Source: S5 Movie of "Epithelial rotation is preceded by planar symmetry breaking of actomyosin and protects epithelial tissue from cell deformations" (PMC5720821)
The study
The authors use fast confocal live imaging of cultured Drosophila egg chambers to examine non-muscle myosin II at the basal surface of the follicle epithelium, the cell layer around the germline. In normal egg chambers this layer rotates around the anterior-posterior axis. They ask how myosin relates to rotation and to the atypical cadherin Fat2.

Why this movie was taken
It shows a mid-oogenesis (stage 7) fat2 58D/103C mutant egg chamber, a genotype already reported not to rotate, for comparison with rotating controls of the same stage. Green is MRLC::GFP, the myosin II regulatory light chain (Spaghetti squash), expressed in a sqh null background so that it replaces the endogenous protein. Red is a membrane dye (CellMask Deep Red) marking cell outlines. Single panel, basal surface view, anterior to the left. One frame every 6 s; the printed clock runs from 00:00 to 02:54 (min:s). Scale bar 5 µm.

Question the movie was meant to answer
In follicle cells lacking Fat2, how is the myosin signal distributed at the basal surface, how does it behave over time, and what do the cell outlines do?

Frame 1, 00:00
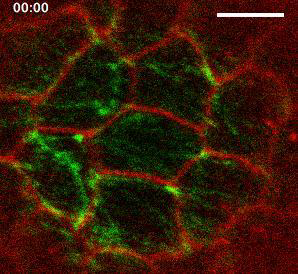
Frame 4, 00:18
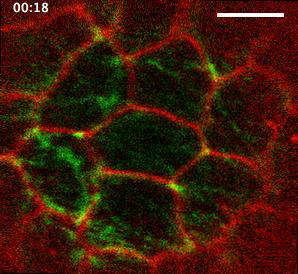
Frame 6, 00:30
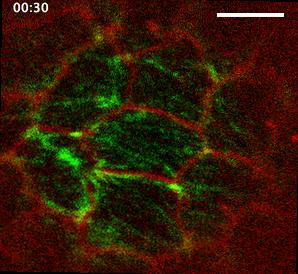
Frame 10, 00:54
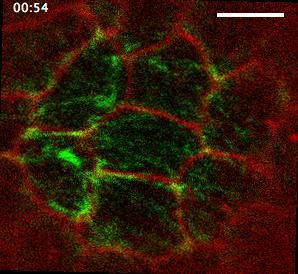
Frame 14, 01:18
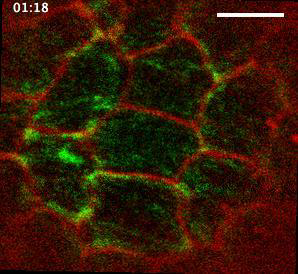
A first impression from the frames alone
A non-rotating cell slowly shrinks and rounds its basal face while its neighbour widens. The anterior cell's basal outline shrinks by about 14% over the movie (measured in the notes), and the adjacent lateral cell gains about 12%. The outline also changes from tapered, with a pointed corner at the side away from the two-armed neighbour, to blunter and rounder by frames 24-30. The decline is gradual and follows no single myosin pulse. Inference: successive pulses at changing sites in one cell may ratchet its basal face smaller when forces are not aligned with neighbours or spent on migration. If so, uncoordinated myosin would deform individual cells in a layer that does not rotate. Focus or tilt drift could produce part of the change, because membrane sharpness varies.

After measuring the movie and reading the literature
One stalled egg-chamber cell shrinks, its neighbour widens
In one fly egg chamber that cannot rotate, one surface cell loses about an eighth of the area of its base in three minutes while the cell beside it widens, an example of the cell deformation the authors already measured and reported.

What cannot be tested comes first. There is one stage 7 fat2 movie, one optical plane and 174 s, so neither repetition nor cause can be established, and the myosin-area test shows no coupling beyond chance in the focus-stable frames.

The observation itself holds. Of five cells with usable outlines, two change by more than 10%: the anterior cell loses 13-14% and the neighbour below the central cell gains about 11%. The other three stay within 5%, the central one at +0.7%. The shrinking cell becomes slightly rounder (0.75 to 0.79). Its lower-right corner retracts, but most of the loss comes from its left wall, which raw line profiles confirm without segmentation.

Focus steps at frames 5-6 and recovers at the end. Between those changes the anterior cell still loses 10.7%, but the neighbour gains only 6.8%, so focus probably adds to the neighbour's figure. In haze-matched frames both trends persist, and frames 1-5 against 29-30 give -13.3% and +11.0%. The two cells share a similar haze history yet change in opposite directions, which makes a common depth drift insufficient; slanted side walls remain possible.

In four comparison movies, 0 of 20 usable cells shrank by more than 4.3%. One edge cell in the rotating chamber appeared to gain 9.9%, a warning about curvature.

The first reader inferred that successive pulses ratchet the cell smaller. This is not supported. In frames 6-27 the correlation of myosin rate with area reduction is +0.39 at zero lag, and all lags lie inside the chance level of 0.78; the largest has area leading myosin. An apparent opposite-sign result over all 30 frames depended on the focus step and is withdrawn. Myosin falls in the shrinking, widening and unchanged cells alike, so bleaching or focus may contribute. The broader inference, that uncoordinated myosin deforms cells in a non-rotating layer, is the paper's own conclusion.

The paper reports basal area contractions, unchanged average area and asynchrony among fat2 neighbours, with a weak myosin-area correlation. Fig 4C puts the fat2 median of minimum over maximum area near 0.86; this cell's 0.855 is ordinary. The S5 caption points to deforming outlines, and the Discussion offers a tug-of-war or unspent force. The remaining figures, all opened, do not plot area.

What remains is one cell's steady trend, unexplained by its own pulses. The finding is real but already reported.

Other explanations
1. Focus or tilt drift over a curved surface: about 25% as the main cause, likely a contributor, more for B than A. For: focus step; haze rises mid-movie in A and B while it falls in the upper cells; B's smaller gain in frames 6-27; a rotating edge cell appears to gain 9.9%. Against: A and B have similar haze histories but opposite area changes, and haze-matched frames keep both trends. Slanted side walls are untested.
2. Myosin ratchet (the first reader's mechanism): under 5%; not supported, not excluded. For: gradual near-linear decline; in frames 6-27 area reduction and myosin rate correlate at +0.39 at lag 0. Against: that value, and every lag from -4 to +4, is inside the circular-shift 95% level (0.78), the largest (+0.68) has area leading myosin by 2 frames, and lags with myosin leading by 2-4 frames are negative. Over all 30 frames lags +3 and +4 were -0.74 and -0.79 against a 0.66 level, but that run includes the focus step and I no longer rely on it. No stepwise hold between pulses was seen.
3. Segmentation error: under 3%; raw line profiles agree for A's left wall.

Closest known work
Nearest: PMC5720821 (source, opened), same genotype, stage, probe and phenomenon, pooled over 56 cells from 7 egg chambers. What is left as new: only the description of this one pair and its steady trend.
PMC11001887 (opened at passages): later follicle cells; pre-wave basal myosin pulses precede area reduction by about 1 min, later pulses accompany expansion; different stage and genotype.
PMC5805408 (opened at passages): apical, not basal, pulses of about three minutes in early follicles.
PMC4759631 (opened; only reference-list text returned) and PMC5399299 (abstract only): basal myosin oscillations.
PMC4445457 (abstract only): ratcheted and unratcheted pulses in the embryo.

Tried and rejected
Global scaling: rejected, central cell +0.7%. Focus as sole cause of A: disfavoured by haze-matched and focus-stable frames; less clearly for B. My earlier reading that A's myosin-area rate correlation has the opposite sign to a ratchet: withdrawn, because it did not hold in frames 6-27. My earlier point that A shrinks faster when myosin is low (-0.19 against -0.10 µm²/frame): kept only as descriptive, since other cells' signal also falls. Lagged correlations in a check: smoothed, include the focus step, not used. S4 as a second fat2 test: segmentation failed.

